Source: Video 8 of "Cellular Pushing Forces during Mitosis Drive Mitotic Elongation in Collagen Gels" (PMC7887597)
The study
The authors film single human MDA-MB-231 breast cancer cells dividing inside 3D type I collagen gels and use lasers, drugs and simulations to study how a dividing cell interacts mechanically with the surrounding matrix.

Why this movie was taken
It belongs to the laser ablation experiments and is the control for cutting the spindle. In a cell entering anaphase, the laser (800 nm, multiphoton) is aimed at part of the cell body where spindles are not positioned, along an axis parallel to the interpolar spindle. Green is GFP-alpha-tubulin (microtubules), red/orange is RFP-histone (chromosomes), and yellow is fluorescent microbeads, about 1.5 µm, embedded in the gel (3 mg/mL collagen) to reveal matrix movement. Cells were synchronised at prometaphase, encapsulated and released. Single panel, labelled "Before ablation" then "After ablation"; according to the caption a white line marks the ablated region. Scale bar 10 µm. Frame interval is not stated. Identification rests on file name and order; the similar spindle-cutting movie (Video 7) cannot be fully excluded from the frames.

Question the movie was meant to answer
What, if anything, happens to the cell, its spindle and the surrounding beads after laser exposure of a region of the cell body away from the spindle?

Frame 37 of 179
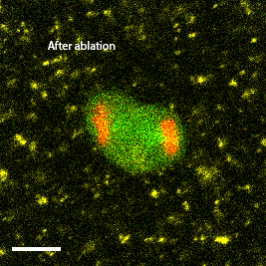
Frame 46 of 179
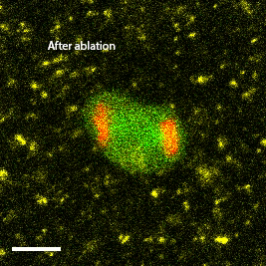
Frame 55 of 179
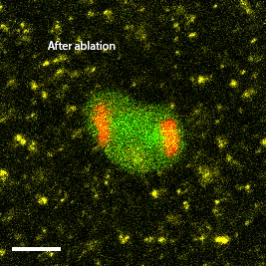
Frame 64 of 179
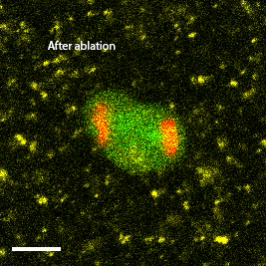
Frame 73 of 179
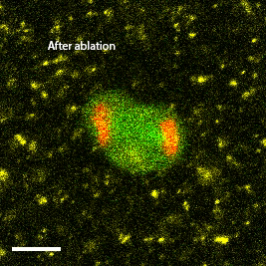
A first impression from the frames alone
Delayed, progressive signal build-up at the exposed site, then a plateau, without mechanical failure. A faint mixed-signal patch present before exposure becomes clearly stronger over successive post-laser images. It is conspicuous by about frames 82-118, and the notes estimate a plateau at three to four times its earlier prominence. Tubulin signal elsewhere falls slightly over the same period. Immediate laser-made fluorescence or scorching would be expected to peak in the first post-laser image, whereas this rise is gradual. A diffuse out-of-focus object in the gel on the same side of the cell keeps a similar look throughout, and plates and beads stay sharp, which argues against drift of the whole sample. Inference: a slow local response, such as oxidised or autofluorescent product, damaged mitochondria or lysosomes, protein aggregation, or organelles gathering at the wound. The 'no effect' control may therefore be mechanically silent but not biologically silent. An intracellular object drifting into focus remains possible.

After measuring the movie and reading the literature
Glow slowly builds where the laser hit
In the one control cell shown, a faint patch under the laser line, already there before the laser, grew about 2.5 times more prominent over roughly ten images; whether the laser caused this is untested.

The tests that would settle cause are not available: no z-stack, no unexposed anaphase cell with beads, no separate bead-channel images. What follows rests on 1 of 1 filmed control cell, with no clean repeat in the one other ablation movie.

This cell is the paper's control for spindle cutting. The laser is aimed beside the spindle, and the authors report that spindle elongation is not disrupted and the matrix does not relax. Figure S9 shows the same cell and line.

The observation stands. A faint patch under the line's middle is present before exposure. Across twenty distinct images its contrast stays near 28 grey levels until the second usable image afterwards, climbs to about 72, and levels off: 2.5-fold in contrast, 3.2-fold in fitted total signal. No other tested cytoplasm changes by more than +3.5, against +41, though the tested positions overlap and amount to about six independent areas. Beads do not move and background does not change. The delay is less secure: a fitted total signal is already 50% up in the first two images afterwards, mostly through width.

Equal red and green gains, and doubled red-green noise covariance, suggest the light is in the channel displayed yellow, excited at 405 nm for beads. Against that, green noise did not increase as it should, and video compression mixes the colours. Clumped tubulin or histone label is unlikely, not excluded. Autofluorescence and bead material cannot be told apart.

For a laser response: the patch sits at the line's midpoint and rises after exposure; multiphoton damage is known to create fluorescence, and cytosolic exposure can trigger spreading mitochondrial injury. Against it: the patch existed already, is a blob rather than a stripe, and no bleached stripe marks the line.

The main rival is an existing body moving in depth or rearranging. Its centre shifts about 1 um while one chromosome plate shrinks in the plane, the other grows, and the outline contracts by 3%, with beads fixed. Fixed beads therefore do not exclude movement inside the cell. Against this, the patch broadens instead of sharpening, and the plates keep changing after it plateaus.

Movie 7 shows no rise in bands beside its line, only small spots under a persistent overlay.

I put movement or rearrangement at about 45% and a laser-triggered response at about 40%. The paper neither reports nor plots the patch. The nearest known result is photodamage fluorescence during multiphoton imaging (PMC4208781); only the post-exposure ramp in a mitotic cell would be new.

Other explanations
(1) Laser-triggered local fluorescence (photoproduct, flavin/NAD(P)H change, organelles gathering), about 40%. For: location at the line's midpoint, flat contrast before and rise after, known photodamage fluorescence. Against: no immediate step in contrast, not line-shaped, seed present before, no clean repeat in Movie 7; with three pre-exposure images a spontaneous start is not excluded. (2) Tubulin or histone label aggregating, or GFP turning red, about 6%. For: flat green noise variance. Against: equal red and green gains and shared noise. (3) Repeated exposure or cumulative imaging damage, about 8%: would give a ramp; schedule not found in the passages read; against, reference cytoplasm does not rise. (4) Stage drift, rescaling or compression, about 1%: against, fixed beads, flat background and flat reference red.

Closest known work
Nearest: PMC4208781 (opened in passages): rising endogenous fluorescence during multiphoton imaging marks photodamage in brain tissue and glioblastoma cells and leaves stable fluorescent compounds. Same: pulsed near-infrared light and added fluorescence. Differs: rise tied to exposure; the passages read show no ramp after a single exposure and no anaphase cell. What is left as new, if the laser is the cause: a post-exposure ramp and plateau in one mitotic cell. PMC12407279 (passages): hyper-fluorescence rising during time-lapse scanning of tissue. PMC4316155 (passages): femtosecond exposure of HeLa cytosol, spreading mitochondrial fragmentation and ROS; no local autofluorescent patch in passages read. PMC9279287 (passages): two-photon damage, NAD(P)H and ROS changes. PMC9984333 (passages): autofluorescence spectra of 800 nm-irradiated fibroblasts. PMC10939229 (passages): photodamage-monitored imaging; no matching time course found.

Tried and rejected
Image 4 (frames 28-36) gave a false spike from the drawn line; dropped. No distinct bleached stripe along the line, so the images give no independent sign that the laser damaged this plane. Stage drift: none. Brightness rescale: background and reference red flat. Movie 7 as a repeat: bands negative, local spots only. Noise test for one shared channel: covariance agrees, green variance does not. An immediate change: absent in the fixed disc, present in fitted integrated signal. Other movies use collagen reflectance or 3D reconstruction, not bead-channel ablation (captions, Methods), and were not opened.

